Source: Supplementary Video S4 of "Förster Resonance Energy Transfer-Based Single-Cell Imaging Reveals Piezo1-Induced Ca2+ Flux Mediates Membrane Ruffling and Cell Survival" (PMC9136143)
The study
The authors use live fluorescence imaging of cultured human cells to examine Piezo1, a mechanosensitive cation channel in membranes. They open it with the chemical agonist Yoda1 and examine calcium, signalling proteins and movement of the cell edge.

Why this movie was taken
It is one of seven movies comparing cell-edge activity under different conditions. This one is labelled "Yoda1 + w/o Ca2+". It shows an MCF-7 breast cancer cell expressing GFP-tagged cortactin, a protein linked to the actin cytoskeleton and used as a marker of membrane ruffles. Brightness (grey scale) reports GFP-cortactin. The medium has no calcium and contains the calcium chelator EGTA. Yoda1 (1 µM) is added during the recording; a "+ Yoda1" label, absent in the first frame, is present in the last. Single panel, widefield microscope, 37°C. The printed clock runs from 00:00:00 to 00:31:00, read here as hours:minutes:seconds (about 31 min). No scale bar is shown.

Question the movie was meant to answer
How do the cell edge and the cortactin signal behave before and after Yoda1 when there is no calcium outside the cell?

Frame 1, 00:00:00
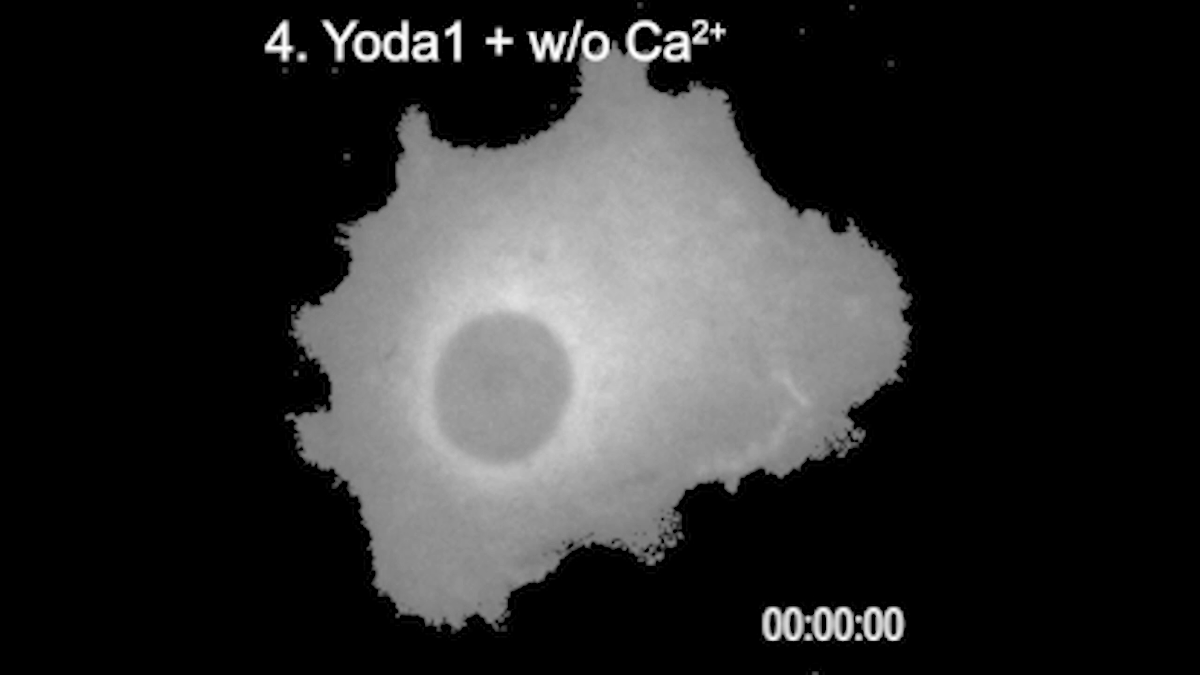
This MCF-7 breast cancer cell is well spread and, before Yoda1, has little cortactin gathered at its edge. Cortactin binds Arp2/3 and stabilises branched actin filaments, so in other cells it concentrates wherever Rac signalling drives lamellipodia and ruffles; unrecruited, it stays diffuse in the cytosol. That is mostly the case here: GFP-cortactin fills the cytoplasm, is lower in the nucleus, and is brightest around it, probably because the cell body is thickest there. The margin bows inward between outward-pointing corners, as expected when contractile actin pulls between adhesion sites, while one broad lobe on the side away from the nucleus bulges outward. The exception is a short, thin cortactin streak with a fainter curved band set back from the margin near that lobe, probably a small ruffle or membrane fold; one frame cannot show whether it is moving. The speckled margin nearby probably reflects thin cytoplasm near the background cutoff.

Piezo1 normally opens under membrane tension and passes cations, including calcium. Yoda1 favours its opening chemically, but with EGTA and no external calcium, open channels should admit almost none, though sodium and potassium can still flow. The experiment therefore asks whether edge activity and cortactin recruitment require calcium entry, or whether channel opening is enough.

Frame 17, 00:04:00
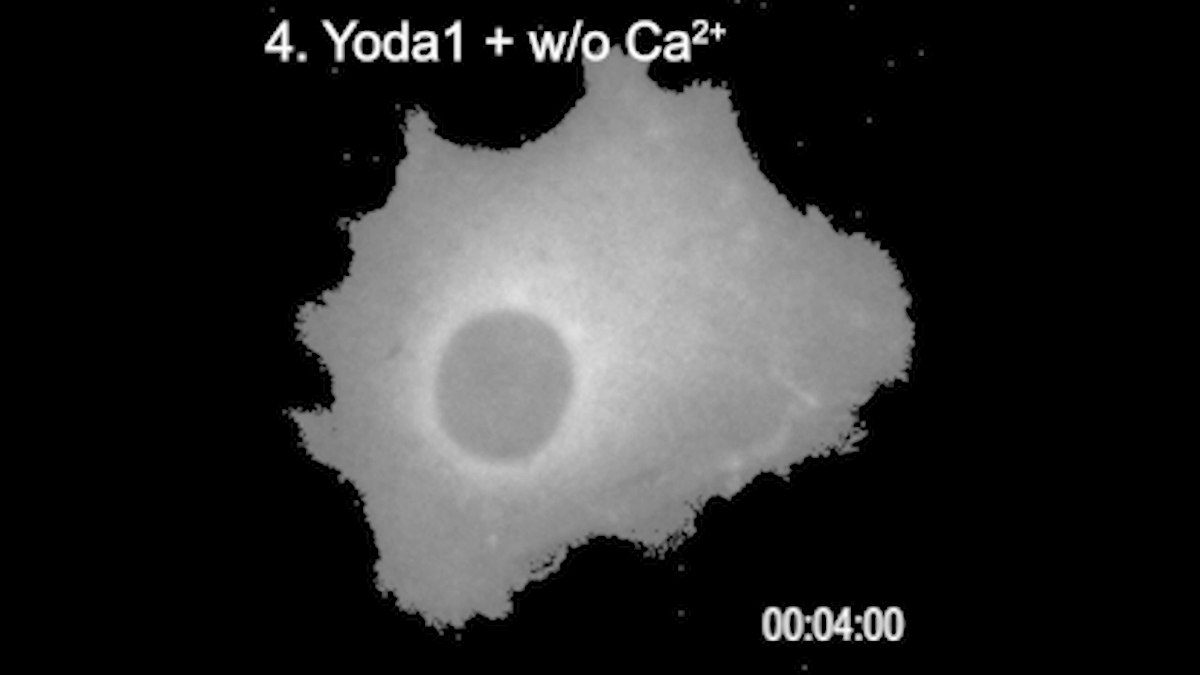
Before Yoda1, with no "+ Yoda1" label yet shown, the cell holds its shape in calcium-free medium. Its corners and inward-bowed margins stay almost where they were and its spread area changes by less than about half a percent, so protrusion and retraction roughly cancel, and no broad cortactin band forms at the edge.

The margin near the streak is the most active. Thin flaps there change shape between about one and three minutes, briefly showing a faint rim before becoming ragged again, and the neighbouring notch largely fills. This probably reflects weak, local branched-actin assembly that does not grow into sustained protrusion, although signal near the background cutoff could exaggerate the change.

The cortactin streak persists for the full four minutes and changes from bent to straighter, without clearly lengthening. The curved band is strongest at about 02:30 and then becomes slightly fainter and patchier. Ruffles in other cells usually sweep inward and vanish within a few minutes, so the streak now looks more like a stable membrane fold or actin-rich structure than the small ruffle I suggested. This is the baseline for judging Yoda1.

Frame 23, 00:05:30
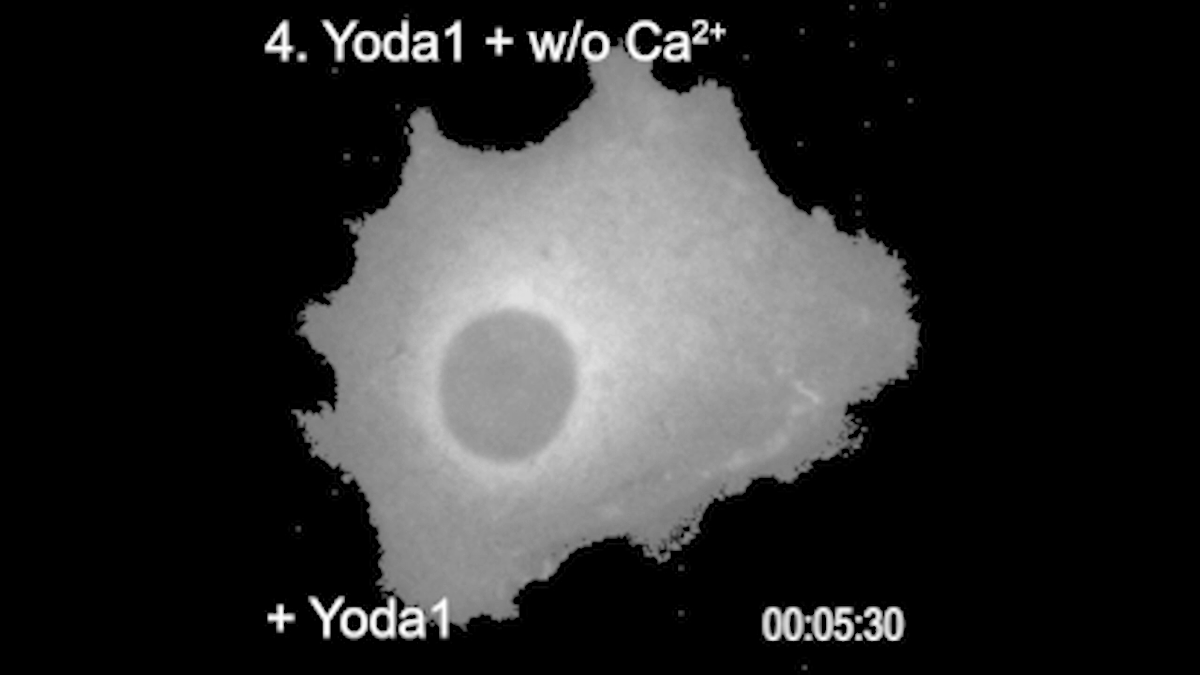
Yoda1 has now been added (its label appears at 00:05:00), but in its first half-minute or so the cell shows no clear response. The corners and inward-bowed margins keep their form, the spread area is unchanged, and no cortactin rim forms along the edge; the whole cell shifts slightly, nucleus included, which is probably the stage moving as drug is added. In other cells with external calcium, Yoda1 raises cytosolic calcium within seconds to a minute or so, while actin remodelling can lag. This quiet therefore fits blocked calcium entry, but it is too early to count as a negative result.

The ragged gap in the lower margin had largely filled before Yoda1. By 00:05:30 the cortactin streak looks shorter, kinked and crisper, but the nuclear rim and cytoplasmic texture sharpen in the same frame, so a focus change accounts for much of this. The curved band keeps about the strength it had at 04:00. A small fleck at the edge of the lower notch hints at weak local actin assembly, though it too is seen at this sharper focus. The streak bends as well as persists, which makes my "stable fold" reading less secure.

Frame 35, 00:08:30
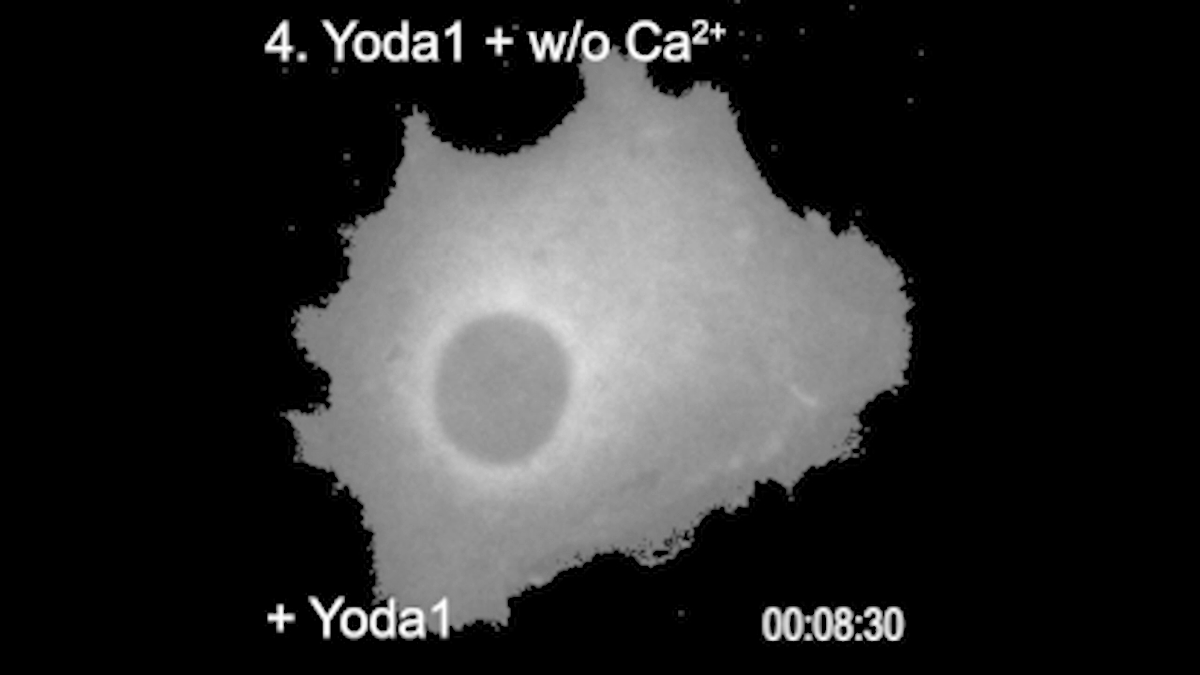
About three and a half minutes after Yoda1, the cell shows no edge-wide ruffling, but it has begun to spread slightly. GFP-cortactin remains diffuse and the corners keep their form. In A431 cells in calcium-free solution, Yoda1 does not raise cytosolic calcium [PMC9012786], so the absence of a cortactin rim fits open Piezo1 without calcium entry failing to trigger broad branched-actin assembly. The movie does not itself show that the channels opened.

The spread area, flat before Yoda1, begins to rise between about 05:30 and 07:00 and is about 2% larger by 08:30. Most of the gain is along the lower margin, whose inward bow becomes shallower, more than the slight whole-cell shift explains. Small cortactin flecks line this edge early on and mostly fade, consistent with a weak branched-actin push; relaxed contractile tension could also contribute. Local filling occurred before Yoda1 too, but then it was offset by losses elsewhere. The timing after the label leaves open a calcium-independent drug effect, a response to the solution addition, or spontaneous spreading.

Nearer the broad lobe, the curved cortactin band holds until about 07:00 and then weakens, while the streak loses its kink and becomes a smooth, short line.

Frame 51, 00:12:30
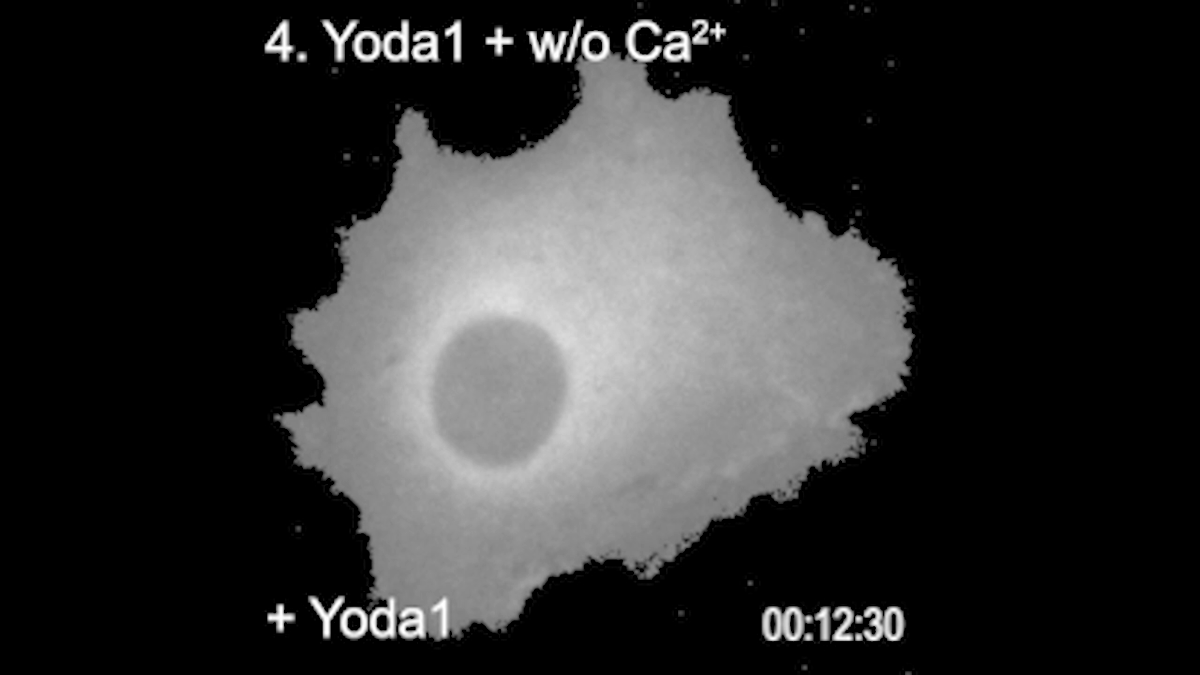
Seven and a half minutes after Yoda1, the cell has still not started edge-wide ruffling, yet it keeps spreading slowly: its area is now nearly 4% above the baseline, with no cortactin rim to match. This further separates slow edge advance from the broad cortactin response, which probably needs calcium entry; only comparison with calcium-containing medium can show that directly.

The lower margin fills a small notch by about 00:10:30, and the thin flap beside the broad lobe extends slightly, leaving a sharper indentation between them by 00:12:30. A small cortactin patch appears near this flap from about 00:09:30 and lines the indentation by the end, consistent with local Arp2/3-driven assembly that does not spread along the edge. On the nuclear side, the pointed corner starts to push outward, with no clear cortactin enrichment.

Behind the margin, the curved band keeps weakening and breaks into flecks as the edge advances away from it; it may mark an older edge or fold that is being left behind. The streak stays visible through 12:00 and then is briefly faint at 12:30, probably as its actin turns over or a membrane fold flattens; general sharpness does not change with it.

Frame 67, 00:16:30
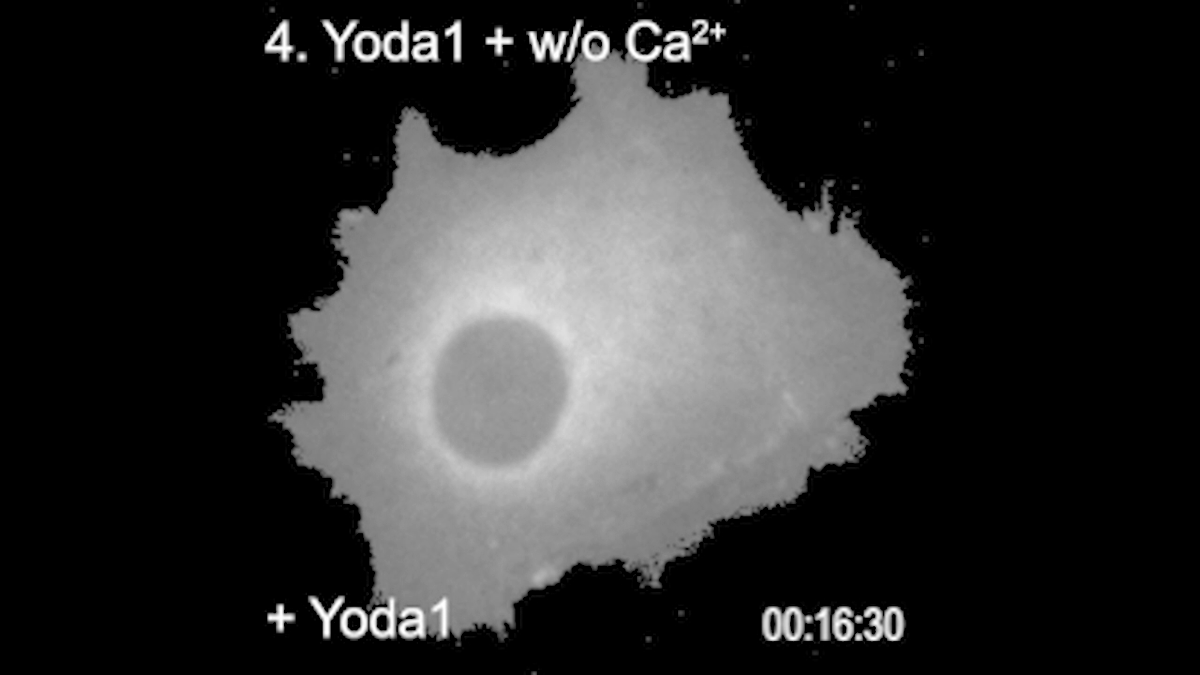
More than eleven minutes after Yoda1, the cell still makes only local cortactin structures, while its area has crept up to about 5% above baseline. Most GFP-cortactin remains diffuse, so there is still no sign of a broad ruffling response without external calcium.

In the inward-bowed notch on the nuclear side of the lower margin, cortactin outlines the edge at 13:00, breaks into spots, then gathers into a compact patch by 16:30. This is probably a small focus of branched actin, perhaps a tiny ruffle; the edge barely advances there. On the opposite shoulder of the broad lobe, a small cortactin patch is present by 13:00 as a slit deepens beside it, and a thin spike shoots out next to the patch between about 15:00 and 16:30. The spike reaches past the earlier edge, suggesting a filopodium growing from a cortactin-rich base, although slight flattening of the shoulder means retraction fibres could contribute to its neighbour. On the nuclear side, the pointed corner continues outward, and the ragged corner above it first extends a thin, holed flap by about 15:00 and then gains cortactin at 16:00-16:30.

The streak returns at 13:00, dims by 14:30 and reappears at a steeper angle by 15:30. Repeated local actin assembly or a shifting membrane fold could explain this.

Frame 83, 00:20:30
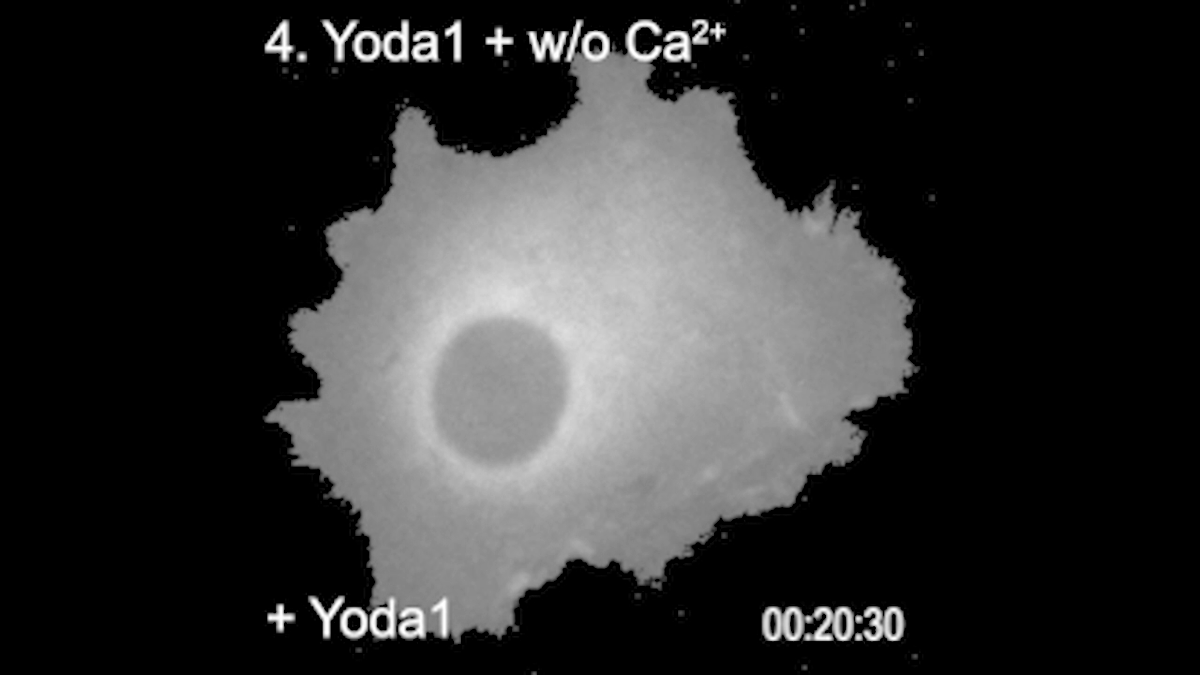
Fifteen minutes after Yoda1, the cell gathers cortactin only in small, separate patches, so prolonged agonist exposure without external calcium has not produced a broad ruffling response. Its slow spreading has brought the area to about 6% above baseline and is now levelling off.

On the nuclear side, the ragged corner whose thin flap had already extended carries cortactin until about 18:00, fills its gaps and rounds into a small lobe by about 19:00, while the enrichment fades. Cortactin therefore arrives after the first thin protrusion and accompanies its filling, as if branched actin thickens and widens a flap already made; thin cytoplasm rising above the background cutoff could add to the apparent growth. The next corner becomes rounder, and the pointed corner beyond it completes a gradual outward push, reaching the edge of the recorded field by 19:30 without clear cortactin enrichment.

In the lower notch, the compact cortactin patch spreads along the edge by 18:30, then resolves into separate foci, probably as actin assembly shifts sideways; the margin barely advances. A second short streak appears just inside the lower margin from about 18:30. The spikes beside the broad lobe gain a wider base with brighter cortactin by 20:30, favouring active protrusion over retraction fibres. The original streak fades at 18:30 and returns longer, continuing its earlier fluctuation.

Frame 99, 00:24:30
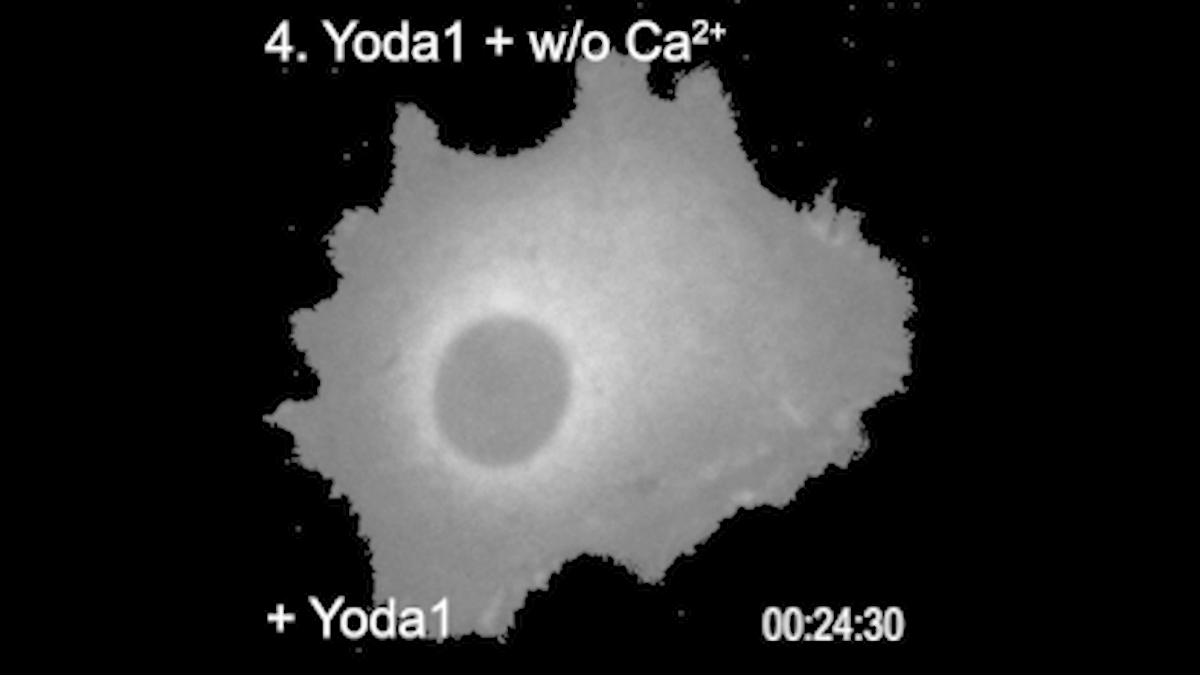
Nineteen and a half minutes after Yoda1, the cell is still making only local protrusions, with most cortactin diffuse and no continuous ruffle around its edge. Its slow net spreading has stopped: the area has stayed near 6-7% above baseline since about 21:00, so local gains and losses again roughly cancel.

The clearest new activity is at the upper corner between the broad lobe and its neighbouring corner. Its flat end becomes peaked by 23:00, then pushes outward as a narrow, rounded finger that reaches full length by about 24:00, while one shoulder draws in. Cortactin is barely raised in the finger by 24:30, so the initial push probably needs little cortactin-rich branched actin, or uses unbranched bundles, with retraction of the shoulder helping to reshape the corner.

The indentation beside the broad lobe largely fills by 21:30 and stays filled, with small cortactin spots nearby at the end, and a brighter spot forms on the adjacent lower margin at 24:00-24:30. The neighbouring spikes vary in length but do not advance steadily; cortactin persists at their bases, so they look maintained rather than growing. In the lower notch, an edge focus fades, returns at 22:30-23:30 and weakens again, while a short cortactin streak appears inside the adjacent corner. The rounded nuclear-side corner also regains cortactin at 24:00-24:30.

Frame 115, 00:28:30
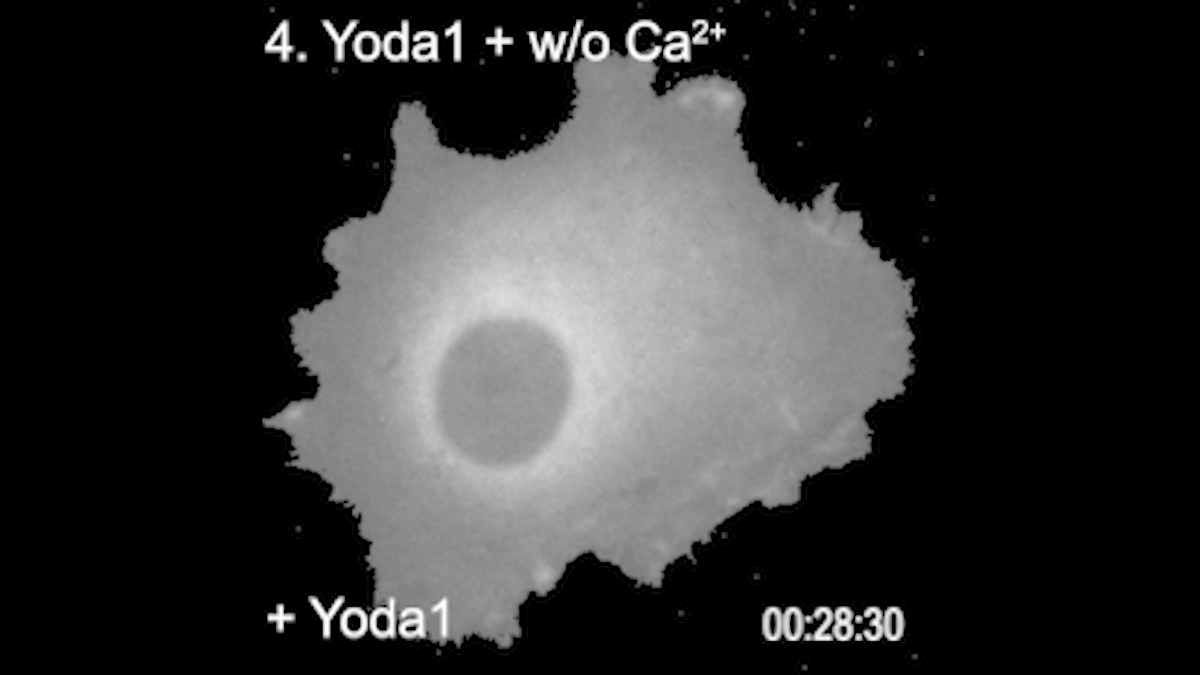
The cell now makes its strongest cortactin-rich protrusion so far, yet it stays confined to one upper corner. Twenty-three and a half minutes after Yoda1, there is still no continuous ruffle around the edge.

The finger there gathers cortactin at its tip by 25:00-25:30, then broadens into a rounded cap by 26:30. The tip pulls back slightly while the cap spreads sideways, so actin assembly has probably shifted from its front to its flank. By 27:30 cortactin forms a partial ring, and by 28:30 an arc just behind the margin, brightest at the outer side. This suggests a small ruffle lifting or folding back. Local branched-actin assembly can therefore proceed without external calcium, though a late drug effect here cannot be excluded.

In the lower notch, cortactin gathers into a compact patch by 26:30 and persists, while the streak in the adjacent corner fades. A pointed nuclear-side corner also gains cortactin by 28:30. The spikes beside the broad lobe hold without net advance.

